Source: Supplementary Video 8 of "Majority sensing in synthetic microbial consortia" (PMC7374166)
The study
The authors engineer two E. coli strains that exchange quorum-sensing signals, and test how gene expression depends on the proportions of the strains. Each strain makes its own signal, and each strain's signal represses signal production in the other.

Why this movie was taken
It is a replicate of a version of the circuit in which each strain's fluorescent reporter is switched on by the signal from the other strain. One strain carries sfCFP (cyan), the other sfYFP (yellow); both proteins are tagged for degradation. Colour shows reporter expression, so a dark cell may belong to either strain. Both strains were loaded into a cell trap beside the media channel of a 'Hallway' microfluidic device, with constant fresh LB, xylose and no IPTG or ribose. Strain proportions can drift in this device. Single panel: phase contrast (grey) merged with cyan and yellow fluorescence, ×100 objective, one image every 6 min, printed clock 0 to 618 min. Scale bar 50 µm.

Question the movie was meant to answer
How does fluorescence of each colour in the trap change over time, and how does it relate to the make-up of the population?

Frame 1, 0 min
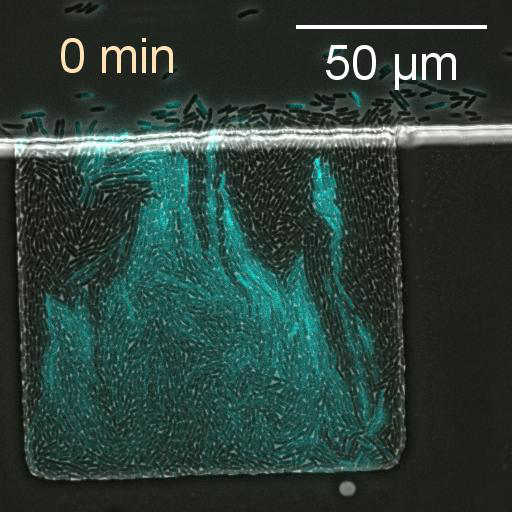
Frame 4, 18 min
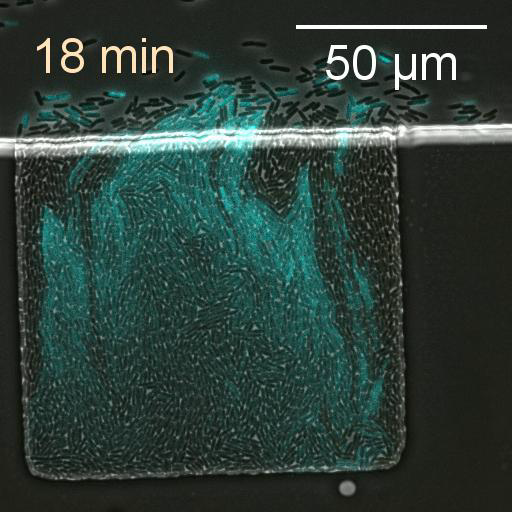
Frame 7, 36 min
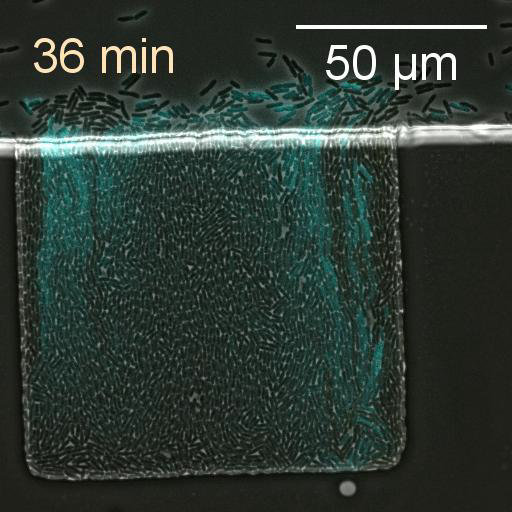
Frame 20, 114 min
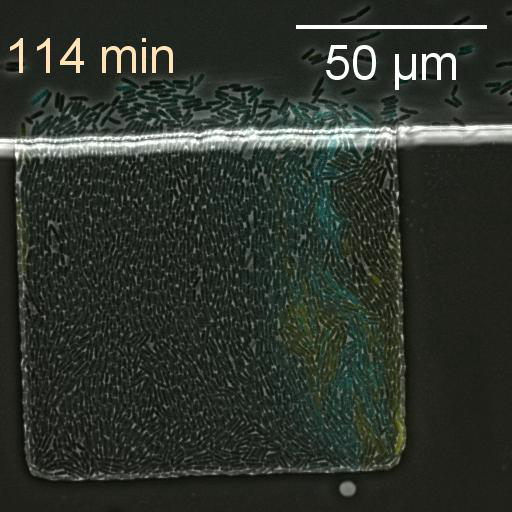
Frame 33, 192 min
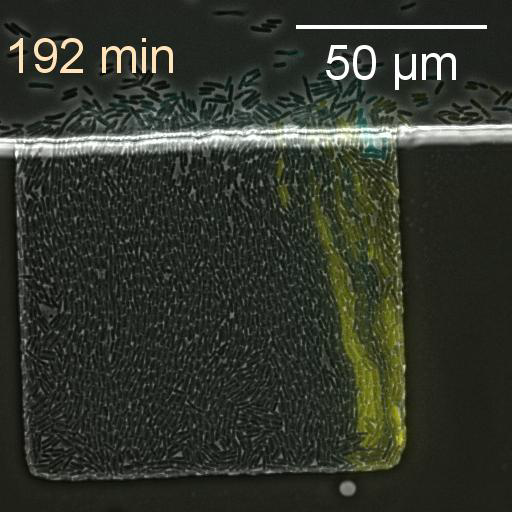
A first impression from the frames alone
Partner induction looks much shorter-ranged than free diffusion of a small signal across this trap would suggest. Seen: as the core darkens (18-84 min), sfCFP survives mainly in a band of very roughly 20 µm beside the dark sfYFP-strain lineages, including deep in the trap. Established: small quorum signals cross 100 µm of water in tens of seconds. With loss mainly at the open side, a lateral gradient should extend over a length comparable to trap depth (about 90 µm). Inference: the sharper band implies a steep threshold response, strong uptake or hindered diffusion between packed cells, a bistable front between toggle states, or recent history carried by slowly clearing reporter.

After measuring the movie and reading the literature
Partner signal reaches only some twenty micrometres
In three of the three traps where it could be measured, cyan bacteria glowed mainly within roughly 10-30 micrometres of the partner strain; a likely but untested reason is that both strains were built to make an enzyme that destroys the signal.

The cause below is untested: no movie omits the signal-destroying enzyme, and none uses plain sender and receiver strains.

In this circuit cyan cells light up on receiving C4-HSL from the partner (yellow) strain. Cyan fills the sheet, then drains from the core but survives beside partner cells. I confirm this in 3 of 3 testable minority-wins traps. In Video 8 the core clears with a half-life of 9-12 min, while a deep right band keeps a peak of 19-26 units over a floor of 5 at 48-84 min, falling by 80% within 17-22 um. Video 6, with a straight interface, has an e-length of 10-14 um in 16 of 16 frames; Video 2, 9-22 um in 15 of 15. Video 7 is too intermixed. Majority-wins Video 1 lacks the bright border.

Could free diffusion do this? In a model of Video 6 with loss only at the mouth, 1 of 12 cases fits the width, needing Hill coefficient 4 and a high threshold; none does with the paper's value of 2. With signal decay over 15-40 um inside the trap, 8 of 36 cases fit. Two measurements go against a simple reading. The seen band is brighter at the mouth than deep, which 0 of 48 cases reproduce. And the band narrows as it fades in all three movies, so a threshold response contributes.

The first reader listed threshold, uptake, hindered diffusion, bistability and memory, but missed a designed-in sink: both strains carry AiiA, a lactonase, under a xylose promoter, and the chip medium held 2 mM xylose. Loss mainly at the mouth is thus a doubtful premise. I put in-trap removal at 0.65 as main cause, AiiA itself at 0.55. Memory fails as sole cause: 48 min after 36 min the deep right band is no dimmer and the mid band keeps half. But the left band of Video 8 simply fades, so 3 of 4 bands, not all, outlive clearing. The toggle probably sets when the band vanishes, since in Video 6 it falls as partner yellow rises.

The paper shows such a band in Fig. 6b without comment, plots averages in Supplementary Fig. 9, and its model omits signal diffusion and degradation. The nearest paper I opened, PMC8055654, measured 5-13 um for absorbed peptides against 87 um for a freely diffusing one and names degradation as another route; PMC7228966 shows AHL degradation shaping distance dependence. What remains new is a number for C4-HSL among lactonase-carrying cells. The reverse, C14-HSL arm is flatter at one interface (39% down over 28 um at 60 min), possibly by saturation.

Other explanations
1. Passive diffusion plus a steep threshold. For: 1 of 12 no-decay model cases fits the width (Hill 4, threshold 3x the interface signal); bands narrow while fading. Against: that case makes the mouth five times dimmer than the back (0.21), further from what is seen than the decay cases, though they fail too; needs twice the paper's Hill coefficient. 0.2.

2. History in slowly clearing reporter. For: the V8 left band fades steadily (1 of 4 bands); the V8 mid right band also only declines. Against: core half-life 9-12 min, so 48 min of clearing should leave under 7%, while the deep right band holds or rises (8.6 at 36 min, 12.9 at 84) and the mid band keeps half. Flow of brighter cells into the measured box could raise it and was not tracked. Video 2 bands last hours; Video 6 band half-life is 36 min against 18 min far away. As sole cause 0.03; as contributor to the left band, likely.

3. Bistable toggle front. For: the Video 6 band falls as partner YFP rises and is nearly gone by 96 min. Against: the cyan promoter reports incoming C4-HSL directly. Good account of lifetime, poor account of width. 0.07.

4. Hindered diffusion alone. Against: if loss is at the mouth, lower D cancels from the steady profile shape; reverse induction in Video 6 is flatter, one interface only. 0.03.

5. Optical bleed or edge artefact. Against: cyan extends many cell widths on one side only, and the bright border is absent in Video 1. 0.02.

6. Removal by cells other than AiiA, such as uptake: not separable here; part of the 0.65. AHLs are classed as non-absorbing (PMC8055654).

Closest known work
Nearest, opened at keyword passages: PMC8055654, Short-range quorum sensing controls horizontal gene transfer at micron scale. Same: response against distance from producers in a microfluidic chamber; e-fold ranges 87 um (ComQXP), 13.4 um (PlcR-PapR), 4.7 um (RapP-PhrP); says enzymatic degradation may also shorten range. Differs: Gram-positive peptides and uptake; AHLs are classed as non-absorbing, long-range. Also opened at keyword passages: PMC7228966, consortia in spatially structured environments. Same: E. coli AHL response falls with distance, set by AHL degradation and promoter cooperativity; includes a C4/C14 circuit with aiiA. Differs: chambers joined by cell-free channels, 2-250 um. PMC7374166 is the source. PMC4726700, PMC8489724, PMC3776789: search listing only. Left as new: a measured 9-22 um reporter decay length for C4-HSL induction inside a packed trap of AiiA-carrying cells. Work on signal-destroying cells narrowing activation zones was sought without a hit; I recall it exists, unchecked, so even this may not be new.

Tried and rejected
- Memory as sole cause: rejected, but kept as likely for the V8 left band.
- Passive diffusion: 11 of 12 model cases miss the width, 1 fits. Not excluded.
- Depth trend as proof of decay: given up; 0 of 48 cases reproduce mouth brighter than deep.
- Constant band width: withdrawn; all three movies narrow as they fade. An earlier statement of a tenfold V6 brightness fall at constant length is corrected to about eightfold (147 to 18).
- V8 exponential fits in mid-depth rows: unusable.
- V6 blue reaches 255, with the 99.9th percentile 251-253 in 3 frames, partly the mouth bar, so peaks may be slightly compressed. V6 deep profiles after about 84 min are contaminated by yellow.
- V2 e-lengths at 120-204 min are inflated by possible partner cells on both sides (far-end signal 7.5-11).
- Halo under the yellow patch in Video 2: present in 9 of 9 frames, 7-16 units against floor 5, half-falls 2-8 um; too affected by yellow bleed for a length.
- Opposite gradient in Video 1: few usable rows (3-43) and yellow bleed; not proof.
- Source text was opened alongside the first measurements, so the reading was not blind to the lactonase.

